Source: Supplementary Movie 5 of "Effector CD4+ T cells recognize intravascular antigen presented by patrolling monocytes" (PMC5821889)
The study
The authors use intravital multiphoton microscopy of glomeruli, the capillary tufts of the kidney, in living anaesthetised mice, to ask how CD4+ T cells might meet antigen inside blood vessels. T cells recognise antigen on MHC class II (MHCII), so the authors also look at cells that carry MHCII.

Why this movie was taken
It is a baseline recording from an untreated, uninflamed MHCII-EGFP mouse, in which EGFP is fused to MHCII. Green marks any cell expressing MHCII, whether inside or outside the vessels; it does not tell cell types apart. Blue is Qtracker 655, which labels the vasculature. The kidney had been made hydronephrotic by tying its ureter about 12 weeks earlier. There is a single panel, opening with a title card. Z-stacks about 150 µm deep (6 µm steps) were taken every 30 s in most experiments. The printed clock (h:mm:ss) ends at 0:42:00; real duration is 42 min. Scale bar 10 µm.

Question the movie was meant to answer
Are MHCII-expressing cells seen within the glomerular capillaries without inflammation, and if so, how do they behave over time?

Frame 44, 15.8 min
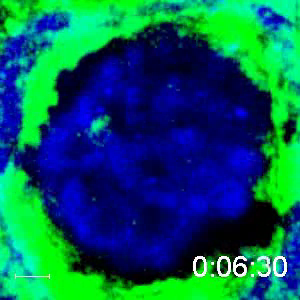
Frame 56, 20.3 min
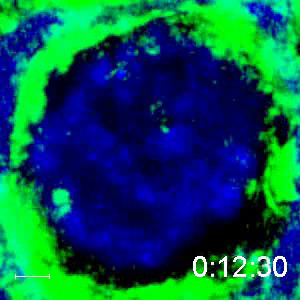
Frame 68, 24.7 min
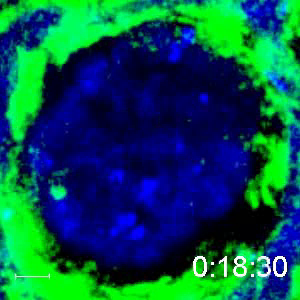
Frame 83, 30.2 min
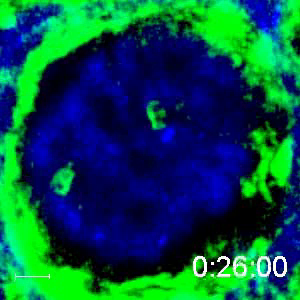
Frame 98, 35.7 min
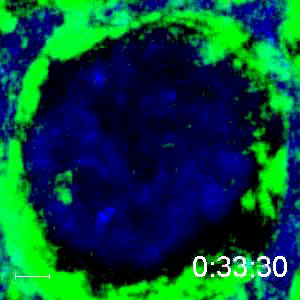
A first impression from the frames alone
One MHCII+ cell switches from sustained crawling to a stop of more than 23 min while still reshaping. Frames: the cell crawls about 25 µm between 0:06:30 and 0:12:30. From 0:18:30 to 0:42:00 it stays within about 3 µm, but keeps changing between knob, ring, crescent and two-lobed forms. Knowledge: patrolling leukocytes dwell for minutes in uninflamed glomeruli, and MHCII+ cells must stay within reach for CD4+ T cells to find them. Inference: two modes in one cell suggest a regulated switch from searching to a stationary, actively probing state, caused by a local adhesive or chemical cue or by contact with an unlabelled cell. Passive lodging would not readily explain the reshaping. The background predicts dwell and crawling, but not this switch within one cell.

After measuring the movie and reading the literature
A crawling kidney immune cell parks, still reshaping
In one uninflamed mouse kidney filter, one immune cell carrying MHC class II crawled about 28 µm along the tuft, turned back about 8 µm, then stayed within about 1.6 µm for the last 23 minutes; its outline flickered, but whether the cell itself was changing shape is not settled.

What cannot be tested comes first. The movie gives one 2D view, no cell-type marker and no unlabelled partner, so depth movement, identity and the cause of the stop are all open. The claim rests on 1 cell in 1 movie, and 1 of 2 crawlers tracked across the paper's movies.

Within those limits the crawl and stop are real. By eye the MHCII-EGFP+ cell is present in every 30 s frame for about 39 min. After removing about 4 µm of tuft drift, it moves 24.7 µm almost straight between 6.5 and 12.5 min at about 4 µm/min, reaches 28 µm at 14.5 min, then turns back about 8 µm by 18.5 min, which the first reader missed. To the end it stays within 1.6 µm, with 0.6 µm net movement from 20 min. An unguided track agrees apart from a few lost frames. Mean squared displacement is flat to 16 min lag, meaning confinement, not slow creep.

The reshaping is weaker. Successive images resemble each other more than shuffled ones, but fixed periglomerular green passes the same test, covaries with the cell (r = 0.36) and shows the same return of similarity at 16 min. This partly meets the reader's own refutation test. Two other static cells, in Movies 7 and 10, keep steadier outlines (similarity 0.91 and 0.87 against 0.75). Adding about matched noise to the Movie 10 cell leaves 0.84, but a larger dose reaches this cell's value. Some true shape change is likely, not proved.

The paper says most crawling MHCII+ cells are monocytes and that those dwelling over 35 min are almost exclusively CD11b+, so a patrolling monocyte that adhered is the best guess. Against it, a Movie 10 cell without visible CD11b stain stayed about 30 min. Passive lodging in a tight capillary is not excluded, and nothing shows a regulated switch or probing.

The source already reports long retention; its legend says occasional cells adhere for longer. Figs 3 and 6 sort cells as static or crawling, and Fig. 3a shows another crawling sequence. I found no description of one cell passing between classes, but the main glomerular monocyte paper could not be opened. Reviews describe search turning to confined crawling near damage, and static phases in glomeruli. The other tracked crawler only slowed.

This is one well-measured example of known retention. Its use is as a caution: labelling each cell static or crawling can hide a change within one cell.

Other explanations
1. Passive lodging in a narrow or poorly perfused segment, jiggled by flow and breathing (about 18%). For: flat mean squared displacement, and outline covariation with fixed periglomerular green. Against: the cell had just reversed by 8 µm. Capillary walls and flow cannot be resolved, so it is open. The first reader's statement that lodging would not readily explain the reshaping is too strong.
2. Regulated switch from searching to stationary probing (about 12%). For: turn-back before the stop; outline variation above the static cell at about matched noise. Against: no cue, partner or integrin readout; that variation is reached by adding more noise; 0 of 1 other tracked crawlers did it; the 1 MHCII+ cell seen beside a T cell (Movie 7) has a stable outline.
3. Apparent stop with movement in depth (about 4%). Cannot be tested without the stack. Against: intensity sum varies by only 17% over the stop.
4. Replacement by another cell (about 1%). Against: no gap or jump by eye in the 30 s series.
Tuft drift as the cause of the crawl is excluded: about 4 µm, mainly along x, against 28 µm, mainly along y.

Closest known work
Nearest: PMC5821889 (source, opened): same movie; long retention, static and crawling classes. Left as new: only that 1 cell passed from crawling to a stop of over 20 min, with a turn-back between. PMC8485030 (opened, passages): review; monocyte search turning to confined crawling on frequent encounter with a target; differs in concerning damage or deposits. PMC5742122 (opened, passages): review; glomerular nonclassical monocyte dwell 15-20 min, short static phases in glomeruli, mixed phenotypes in arteries. PMC10909409 (opened, passages): uninflamed glomerular monocytes, migratory and static, dwell about 17 min; populations only. PMC3898614 (opened, passages): Ly6C-low monocytes in kidney, dwell about 9 min, lengthened by TLR7 signal. PMC9134083 (opened, passages): hits not informative. PMC5024581 (glomerular monocyte paper) was unavailable, so a prior report of this transition there is not excluded.

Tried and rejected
Drift as source of the crawl: rejected. Cell replacement: rejected by eye. Reshaping as pixel noise: not fully rejected; noise matched by ratio is not enough, a dose about 1.7 times higher is. Reshaping as focus or motion: no link with tuft dye, moderate link with periglomerular green, so not cleared. Same stop in the Movie 10 crawler: slows to 0.8-1.7 µm/min, no comparable stop. A first corrected track had undefined values and was redone. Reference cells in Movies 7 and 10 were not drift-corrected.

